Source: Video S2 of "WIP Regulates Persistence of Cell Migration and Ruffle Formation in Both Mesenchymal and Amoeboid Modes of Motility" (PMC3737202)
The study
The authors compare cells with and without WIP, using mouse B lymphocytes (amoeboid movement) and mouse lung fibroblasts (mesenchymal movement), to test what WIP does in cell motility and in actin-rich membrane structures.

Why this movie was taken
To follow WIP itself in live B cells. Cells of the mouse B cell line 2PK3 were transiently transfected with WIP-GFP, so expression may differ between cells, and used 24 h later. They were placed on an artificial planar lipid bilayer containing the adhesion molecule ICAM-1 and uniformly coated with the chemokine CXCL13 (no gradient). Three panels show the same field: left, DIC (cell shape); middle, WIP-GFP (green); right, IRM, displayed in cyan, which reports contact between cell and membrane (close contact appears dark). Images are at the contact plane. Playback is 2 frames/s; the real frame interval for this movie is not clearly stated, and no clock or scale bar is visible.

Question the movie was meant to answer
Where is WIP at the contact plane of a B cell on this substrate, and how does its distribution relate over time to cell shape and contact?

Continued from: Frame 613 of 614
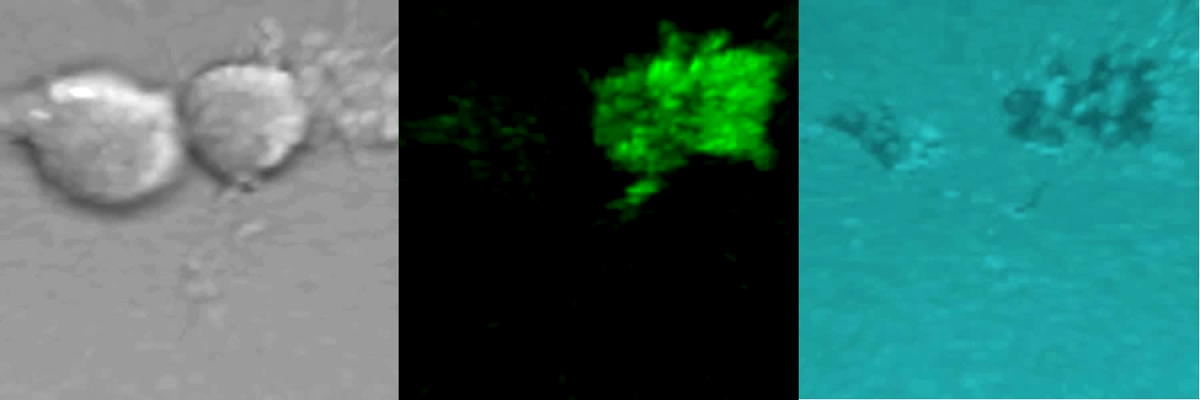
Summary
B cells crawl by coupling actin-driven protrusion to LFA-1 grip on ICAM-1. Uniform CXCL13 can stimulate both but gives no direction. The strong WIP-GFP expresser began with a blunt extension and no clear tight contact (frame 1), then spread until its WIP footprint was about three times larger (frame 403). By frame 177, WIP marked two protrusive sites above small, scattered contacts. These contacts joined into one elongated patch by frame 241. The rear retracted and the body rounded by frame 327, leaving WIP at a polar cap and a new flank lobe facing the neighbour, dimmer between them. From frame 65 to about 377 the body advanced past the neighbour by roughly two-thirds of a cell diameter, broadly toward its ruffled side. It then shifted toward the lobe (by 403) and extended a branched process by frame 453, so this front did not last. It later shortened this process (541–577) and built a branched contact beneath the opposite WIP-rich lobe (613). The neighbour, too faint in WIP-GFP to map, mostly stayed round while remodelling its contact, but tapered or became oblong at times. The real frame interval is unknown and the field probably drifts, so rates cannot be given.

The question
The movie answers partly. At the contact plane, WIP changes place continually, concentrating in ruffles, lobes and the bases of processes (frames 177, 327, 453). It often extends beyond close contact. Its relation to contact depends on age: WIP averages about 1.36 times the cell's median over newly dark contact, but about 1.05 times over contact that has stayed dark for several images, below the 1.23 of the rest of the interior. It is bright over the first contacts (77–127) and those growing beneath protrusions (191–203, 577–613), and dimmer over the middle of established contact (327, 353). WIP therefore follows changing protrusions and newly forming contact better than tight adhesion alone. The smooth, bright knob at frame 453 shows that high WIP need not mean current extension. Only one cell could be mapped, without a volume or actin marker, so local enrichment and WIP's function remain unproven.

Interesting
1. WIP fades over contacts as they age, leaving WIP-poor zones that later refill (frames 127–403, 613). They could mark local actin clearance, as cytotoxic T cells clear cortical actin from the synapse centre soon after contact (PMC4448150), or an organelle or raised membrane. The pattern is fairly clear, its cause uncertain. TIRF imaging of WIP, F-actin and a membrane marker, with free fluorescent protein as a volume control, would test this.

2. The polar knob smoothed by frame 453, then produced a spike and a fringe by 541. Compacted cortex may keep a reusable WIP-WASP pool. Confidence is low, because new protein could have arrived. Photoconverting WIP in the knob would show whether the same molecules enter the fringe; Arp2/3 inhibition would test whether the fringe needs branched actin.

3. The neighbour expanded and fragmented its contact while staying round (277–353). Close contact may be regulated separately from body polarity. Confidence is moderate for this cell, limited by IRM contrast changes. LFA-1 blockade and imaging of labelled ICAM-1 would test whether integrin engagement drives it.

